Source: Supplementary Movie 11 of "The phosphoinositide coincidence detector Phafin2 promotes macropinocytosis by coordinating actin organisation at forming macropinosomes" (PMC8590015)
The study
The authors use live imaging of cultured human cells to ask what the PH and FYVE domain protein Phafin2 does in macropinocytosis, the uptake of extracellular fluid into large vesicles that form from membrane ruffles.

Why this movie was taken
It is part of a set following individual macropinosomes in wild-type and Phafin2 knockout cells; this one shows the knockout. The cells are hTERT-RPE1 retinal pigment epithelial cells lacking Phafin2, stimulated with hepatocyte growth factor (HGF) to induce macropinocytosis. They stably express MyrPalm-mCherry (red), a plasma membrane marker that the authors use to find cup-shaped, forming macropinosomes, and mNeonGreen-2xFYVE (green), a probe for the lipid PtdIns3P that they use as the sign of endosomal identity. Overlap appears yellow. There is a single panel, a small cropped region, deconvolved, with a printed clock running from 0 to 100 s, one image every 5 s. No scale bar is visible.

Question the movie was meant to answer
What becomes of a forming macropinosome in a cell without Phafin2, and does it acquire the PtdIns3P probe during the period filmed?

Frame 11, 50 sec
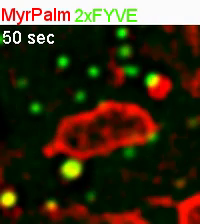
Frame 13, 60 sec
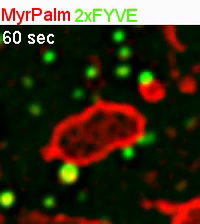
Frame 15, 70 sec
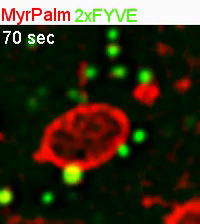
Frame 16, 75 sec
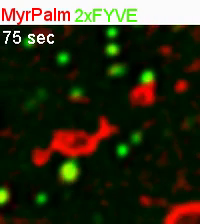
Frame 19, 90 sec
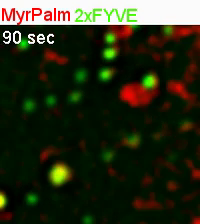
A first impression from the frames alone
The macropinosome collapses mainly across its width, while both poles stay nearly in place. Frames: between 70 and 75 s the broad oval loses most of its width but only a little of its length. The knob hardly moves. The opposite pole draws in slightly and becomes a forked MyrPalm strand ending close to the former wall. Inference: a free, tense vesicle losing fluid should shrink more evenly, so this looks like a bag emptied between two attachments. Those could be residual necks, actin or membrane tethers. Earlier notes treat the knob as the only likely connection; the fork suggests a second one. Lateral actomyosin squeezing is an alternative.

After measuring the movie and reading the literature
Collapsing macropinosome flattens; two anchors not shown
In one cell lacking Phafin2, a large forming vesicle turned within five seconds from an oval into a thin strand with a tail at each end, but the end opposite its knob kept pulling in, so nothing filmed shows that it was held at both ends.

A macropinosome is a bag of surface membrane filled with outside fluid. In cells without Phafin2 many collapse before acquiring the lipid PtdIns3P. The first reader saw one collapse across its width while both ends stayed put, and proposed a bag emptied between two attachments. The decisive tests for that (fast volumes, an actin probe, cutting an end, a fluid marker) cannot be run on this movie, so cause and mechanism stay untested.

In this one event the width loss is real. From 70 to 75 s width halves (65 to 33 px) while length falls 13% (102 to 89 px), at three thresholds. Drift, saturation and repeated frames do not account for it.

Two parts of the description fail. The opposite pole is not held: it moves in by 9, 7, 13 and then 17 px per frame, against 0.5-2 px for nearby endosomes at the last two steps. No strand continues beyond the fork, which is gone by the next frame. And length survives mainly as two thin arms: the body with a lumen shrinks from about 92 x 61 to 46 x 26 px, roughly evenly, although a milder filter that keeps part of the arms gives 66 x 28 px.

Flattening alone needs no anchors. Area falls 66% but outline only 14%, and a bag losing fluid faster than membrane must flatten or fold. The best account is emptying with slack membrane left over, then return to the surface (about 60%, inferred). The far pole retreats toward the knob side and the last remnant lies near the former knob, which hints at an outlet there. Against that, the knob shifts at 80 s and is missing or out of plane at 85 s. Squeezing by a retained actin coat may supply the force; the paper links filamin retention to collapse.

Only 1 other measurable membrane-labelled collapse was found in 5 movies. In Movie 12 the body empties into a single tail, so arms at both poles occur in 1 of 2. Its far pole seems nearly still (5 px) but moves about 11 px relative to a neighbour, so it cannot show that free poles stay put.

The paper prints this same event in Fig. 5i, fork included, and draws collapse as a thin strand in Fig. 5g; it suggests continued or renewed surface connection. A later study saw macropinosomes that missed the PtdIns3P stage shrink into surface-connected tubules and vanish. What is left is the two-armed shape of one event, without shown meaning. The Fig. 5i panel labelled 85 s looks like the movie's 75 s frame.

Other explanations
1. Emptied between two attachments (the reader's inference), about 10%. For: arms at both poles at 75 s, and length held better than width. Against: the far pole retracts 13 then 17 px against local motion of 0.5-2 px; no strand beyond the fork; fork gone by the next frame. A link that broke between frames is not excluded. Tests needed: volumes at 1 s or faster, actin probe, laser cut; none possible here.
2. Squeezing by a retained actin/filamin coat as main cause, about 20%. For: in Supplementary Fig. S5c all of the about 21 knockout vesicles that retained filamin collapsed (read from the plot); the text describes squeezing forces. Against: no actin channel here; the body shrinks about equally on both axes (radius-dependent). It could be what drives the emptying.
3. Tilt or exit from the section, about 10%. For: segmented red signal halves in one step, one section only. Against: nearby green spots remain in view; tilt alone does not explain the small lumen with two arms. It may explain the loss of the knob at 85 s.

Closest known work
Nearest: PMC12406788 (opened). Macropinosomes that miss the PtdIns3P stage shrink, turn into tubules that appear connected to the plasma membrane, and disappear; z-stacks excluded focus loss. Same: shape change and fate. Differs: COS-7 cells, BLTP2. What is left here: only that one event had arms at both poles, with no shown meaning.
PMC8355319 (opened): with a PI3K inhibitor, apparently closed ruffles shrink and retract to the surface. Same: failed macropinosome. Differs: macrophages, failed sealing.
PMC10501449 (opened): actomyosin crumples fused large secretory vesicles. Same: emptying while membrane folds. Differs: secretion, fly gland.
PMC8325962 (opened): scores maturation to the 2xFYVE stage; no collapse geometry in passages read.
PMC5013665 (abstract only): actin-based tension merges fused vesicles into the plasma membrane.

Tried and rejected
Drift (median of matched green spots), threshold choice, saturation and repeated frames do not explain the shape change. No strand beyond the fork at raised display. My earlier use of Movie 12 as a case of a still pole without a tether was withdrawn: measured against its neighbour, that pole moves about 11 px. The knob-as-outlet idea was lowered after the knob was found to move and vanish by 85 s. Early areas in a check were not used because the ring was unfilled; the wall is ragged at 0-5 s in a check. Movie 18 was judged by eye only; Movie 9 is too coarse in time.

